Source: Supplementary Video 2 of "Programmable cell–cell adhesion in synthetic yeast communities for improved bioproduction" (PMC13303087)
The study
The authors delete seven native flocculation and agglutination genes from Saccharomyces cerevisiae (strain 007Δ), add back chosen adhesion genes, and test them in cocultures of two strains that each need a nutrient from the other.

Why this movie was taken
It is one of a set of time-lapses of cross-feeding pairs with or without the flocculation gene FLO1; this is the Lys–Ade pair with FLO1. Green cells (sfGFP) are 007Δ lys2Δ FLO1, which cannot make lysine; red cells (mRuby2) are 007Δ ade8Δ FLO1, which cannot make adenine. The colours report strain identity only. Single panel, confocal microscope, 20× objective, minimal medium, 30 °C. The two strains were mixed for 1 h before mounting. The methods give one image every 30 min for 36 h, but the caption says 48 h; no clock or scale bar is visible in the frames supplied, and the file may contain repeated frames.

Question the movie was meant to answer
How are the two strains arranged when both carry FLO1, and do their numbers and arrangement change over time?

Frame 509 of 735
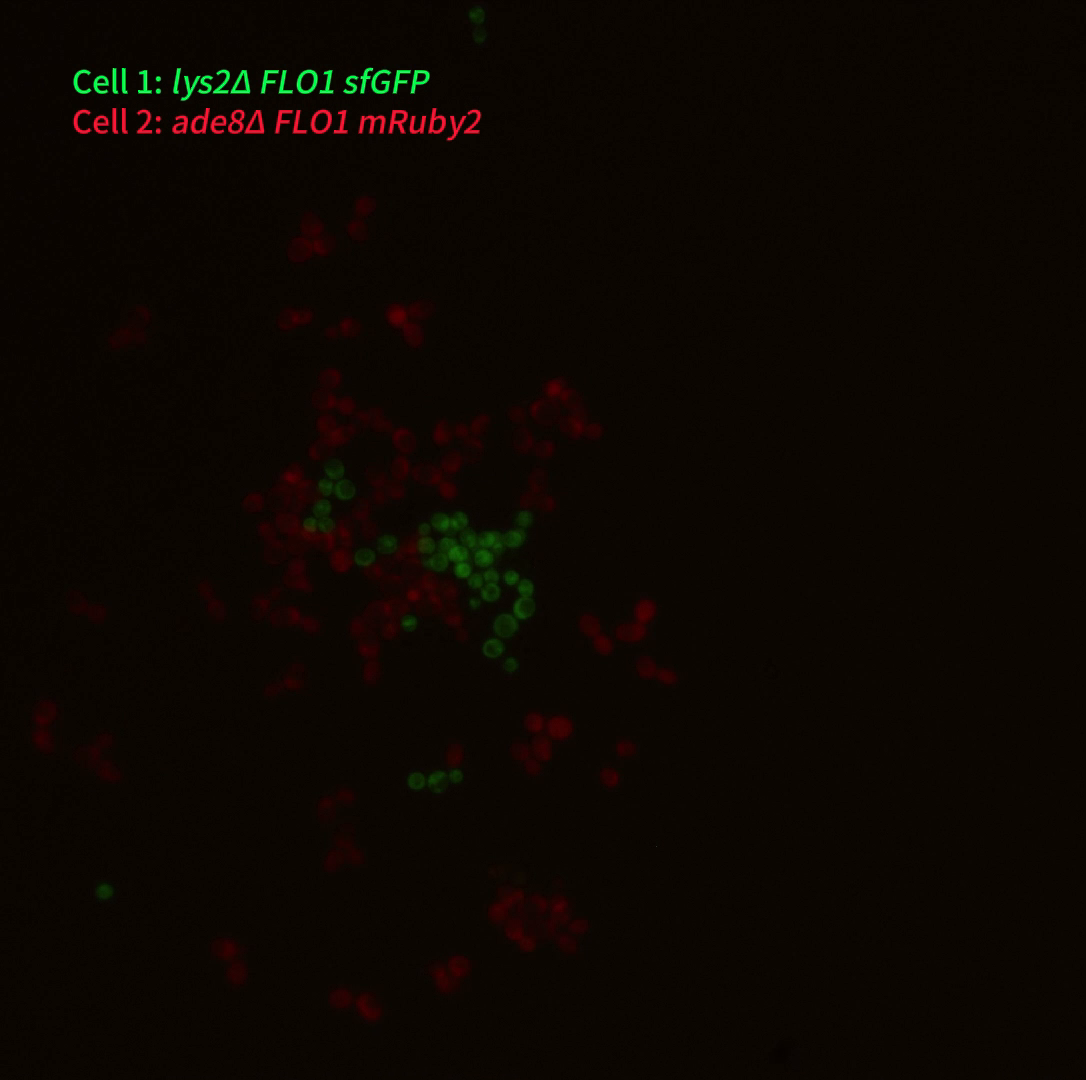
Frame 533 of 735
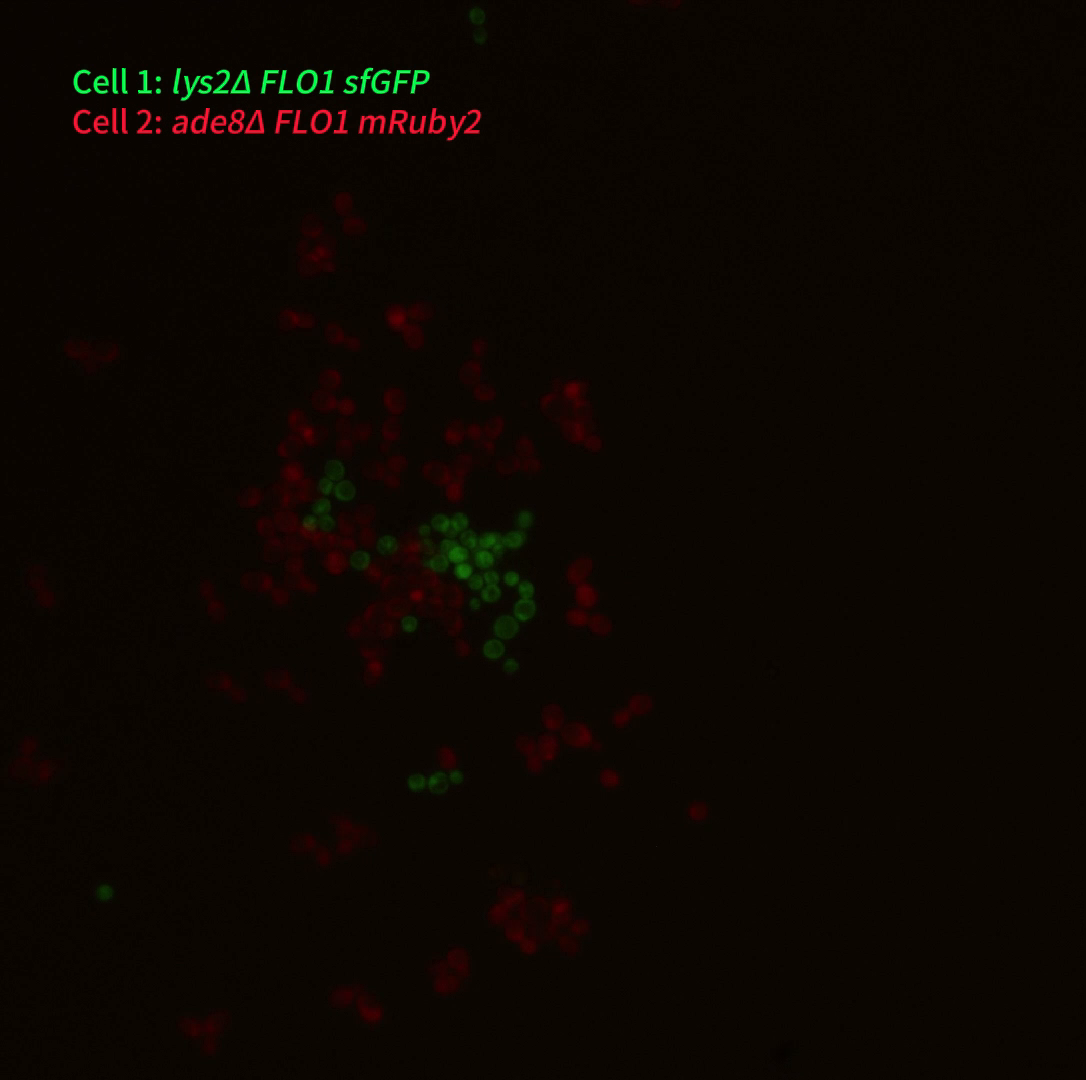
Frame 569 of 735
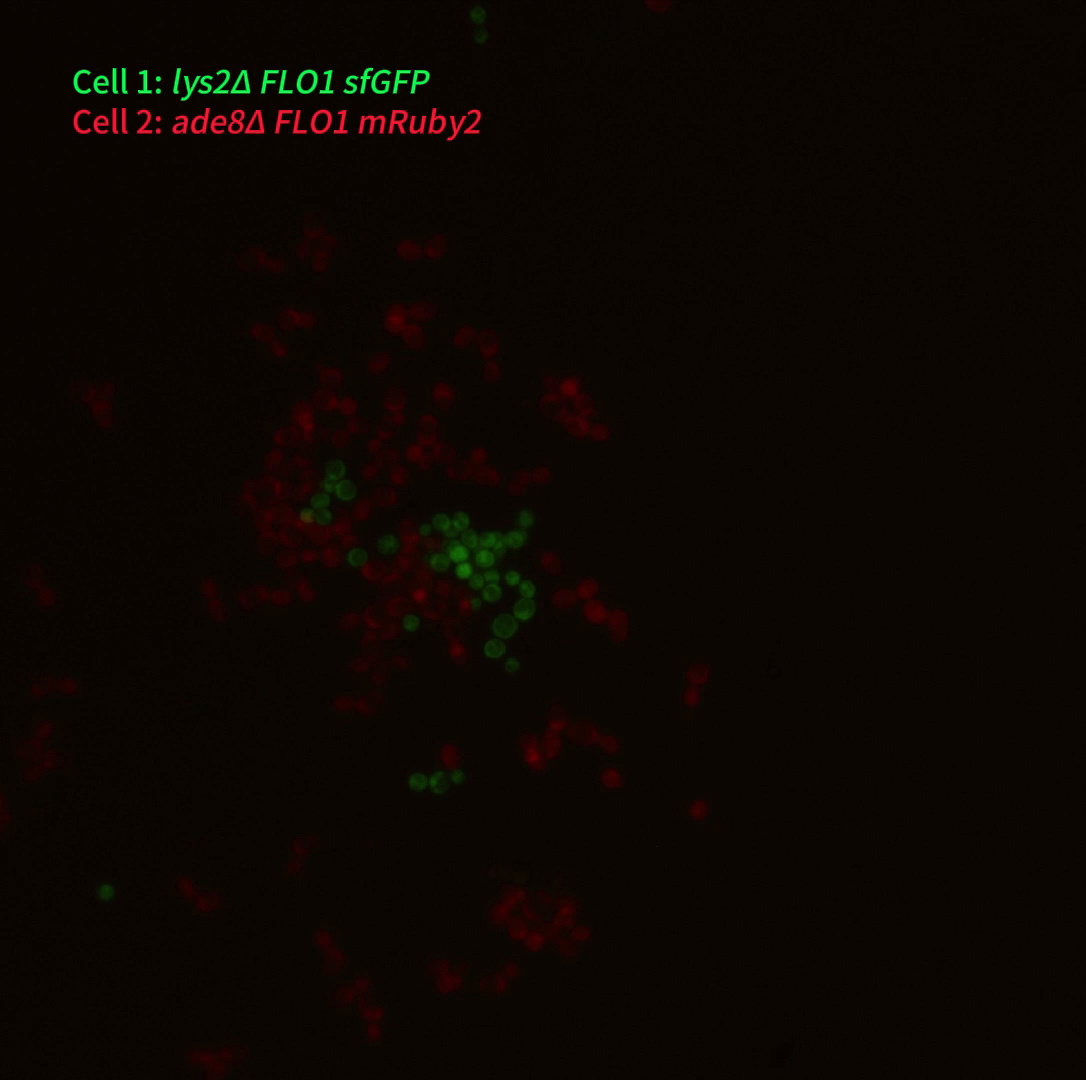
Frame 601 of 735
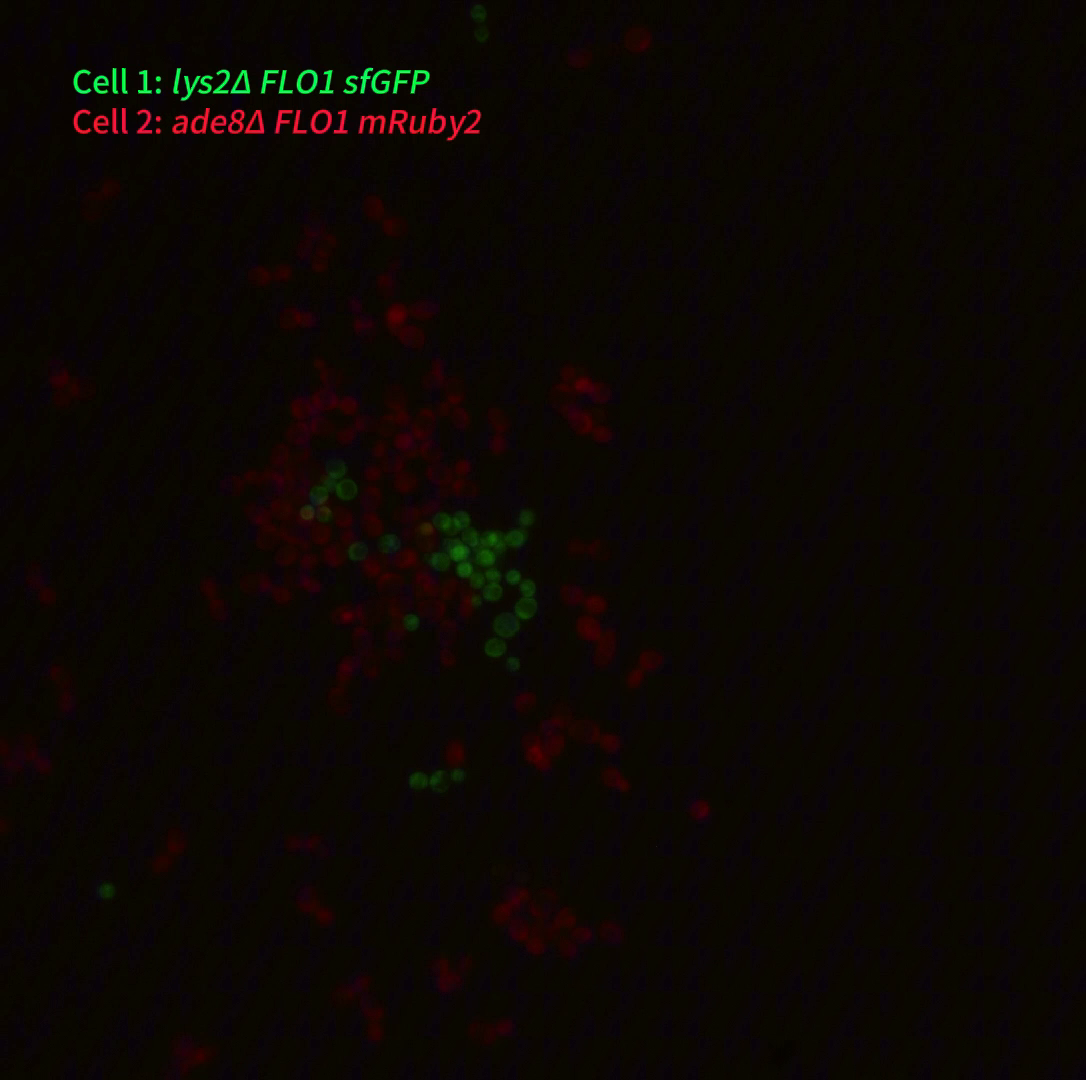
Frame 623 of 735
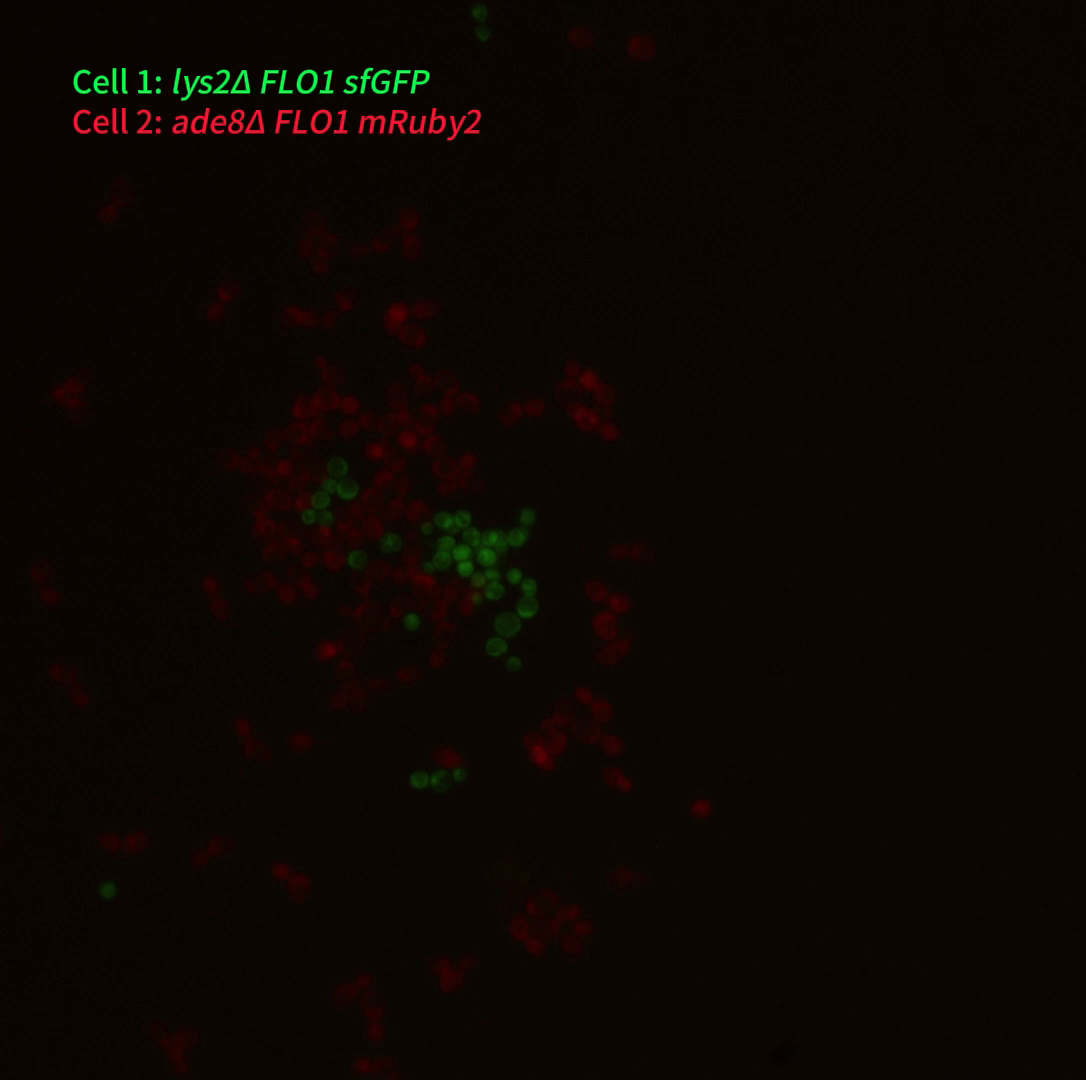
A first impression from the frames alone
The trio cell that keeps its sfGFP is the one nearest an ade8Δ cell; the two farther away fade in place. Seen: from about frame 504 to 630 an ade8Δ cell sits against the right-hand lys2Δ cell. Between 630 and 651 the middle cell collapses and the left cell starts to fade without moving, while the right-hand cell stays visible to 721. The notes treat the ade8Δ neighbour as having failed to rescue the trio, but cell by cell the pattern is the opposite. Inference: a trickle of lysine too small for division may still support survival within about one cell diameter. This is one trio, and the survivor is also the smallest cell, so size, age and proximity are confounded.

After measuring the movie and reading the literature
Starved yeast trio: neighbour probably did not save survivor
In one isolated group of lysine-starved yeast, the cell touching a partner cell kept its fluorescence while its siblings lost theirs, but three of eight isolated cells without such contact in the same movie kept theirs too, so one trio cannot show that the partner helped.

The tests that would settle this (viability dye, lys2Δ cells alone, measured lysine) cannot be run on these files. What follows concerns loss of sfGFP in two Lys-Ade movies.

In one isolated trio the member with an adenine-requiring cell against it kept its sfGFP while its two siblings lost theirs. That is real: left, middle and right measure 33, 23 and 28 at frame 637, 18, 3 and 27 at 639, and 3, 0 and 27 at 719. The right cell is unchanged, so bleaching or refocus will not do.

Details change the meaning. Middle and left drop in the same imaging step. The red cell arrived by 393-397, not 504. The middle cell's edge is 5.8-11.2 px from it, inside a cell diameter, against 1.0-4.5 px for the right and about 20-27 px for the left. A benefit reaching one cell diameter should have helped the middle cell, which was lost together with the distant one.

Among nine isolated lys2Δ cells in this movie, the single contact cell was kept, but so were three of eight without contact. One contact cell cannot separate these. In the control without FLO1, about six of fourteen isolated cells were lost; two singles averaging 184 and 199 px from red were kept, while the group nearest red was lost soon after frame 247. Of 20 disappearances in the main movie, 9 lay within 12 px of red signal; mean distance rank was 0.387 (p = 0.088), and 0.314 from frame 200 (p = 0.017, uncorrected). I do not read this as harm, since red growth displaces and hides green cells and floc cells are not independent. It does argue against strong protection. The relation is not flat, which my reading does not explain.

Size remains open: the smaller cell lasts longest in three of four groups, but in the Video 1 triplet the largest does. The best account is asynchronous starvation loss, with chance and perhaps cell state picking the survivor. This cause is inferred.

In the source paper, the three figures cited for the time-lapse (Fig. 3, Extended Data Fig. 2, Supplementary Fig. 7) and the passages read do not discuss it. The loss itself is known: lysine-starved lys2Δ yeast lose fluorescence and die (PMC7470746), and the lysine-requiring partner enters a death phase first (PMC3552619). Only contact-limited rescue would be new, and it rests on one cell.

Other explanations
(a) Rescue by ade8Δ lysine at short range (about 8%). For: the kept cell is the closest, for about 40 steps, and the strain pair is described as built to overproduce the exchanged nutrients. Against: the middle cell, 5.8-11.2 px from the same red cell, is lost in the same step as the left; 3 of 8 non-contact isolated cells are kept; no protective trend in 20 events.
(b) Size or age as the main cause, part of the explanation above but unproven. For: the smallest or smaller cell outlives its siblings in 3 of 4 groups (this trio; lower-left pair 147 against 198 px; Video 1 pair 156 against 261). Against: in the Video 1 triplet the largest (359 px) is kept and the smallest (153 px) is lost between 501 and 581. Both members of another Video 1 pair are kept.
(c) Detachment or leaving the focal plane (about 5%). Against for the trio: remnants stay in place and the right cell does not move. Not excluded for floc events.
(d) One sibling's loss triggering the other's (about 5%). For: same step, touching cells. Against: n = 1; touching siblings elsewhere are lost at different times.
(e) Bleaching or codec artefact (under 2%): neighbouring cells change unequally; keyframe jumps are at 601 and 721, not 639.

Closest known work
Nearest: PMC7470746 (opened in passages). Lysine-starved lys2Δ yeast with glucose rapidly lose fluorescence, indicative of death, prevented by rapamycin or glucose removal. Same mutation and readout; it uses total fluorescence of populations, not single-cell fate against partner distance.
PMC3552619 (opened in passages). In a lysine-adenine yeast community the lysine-requiring partner divides once or twice then enters a death phase; the adenine-requiring partner tolerates starvation better and releases lysine late. Same exchange, no trio-level comparison in the passages read.
PMC8184212, PMC6548503 (opened in passages): live/dead densities and death terms in lysine limitation, well mixed. PMC10374442 (opened in passages): population dynamics, no single-cell survival found.
PMC12936941, PMC12422018 (not opened, abstracts): local amino-acid exchange in bacterial auxotrophs. One search on contact-promoted survival gave no direct match.
LEFT AS NEW: only the cell-by-cell pattern in one trio, without evidence that the partner caused it.

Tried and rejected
Keyframe artefact at the loss: rejected. Field-wide bleaching or refocus: rejected for the trio by the unchanged right cell. Loss detector: 30 candidates, 10 removed after viewing as likely movers, 20 kept; the sorting was by eye and not blind. It recovered visible positives (right single, fourth trio cell, large lower-left cell, one trio loss); it counted the simultaneous trio loss once, because the fading left cell ended too dim to pass. First memory-heavy script and the hazard part of a check failed and were rerun. Sizes are rough because vacuoles and dimming distort the threshold. Video 1 distances are track means over different windows and some tracks are broken; no formal test was run there. Video 4 was not measured.

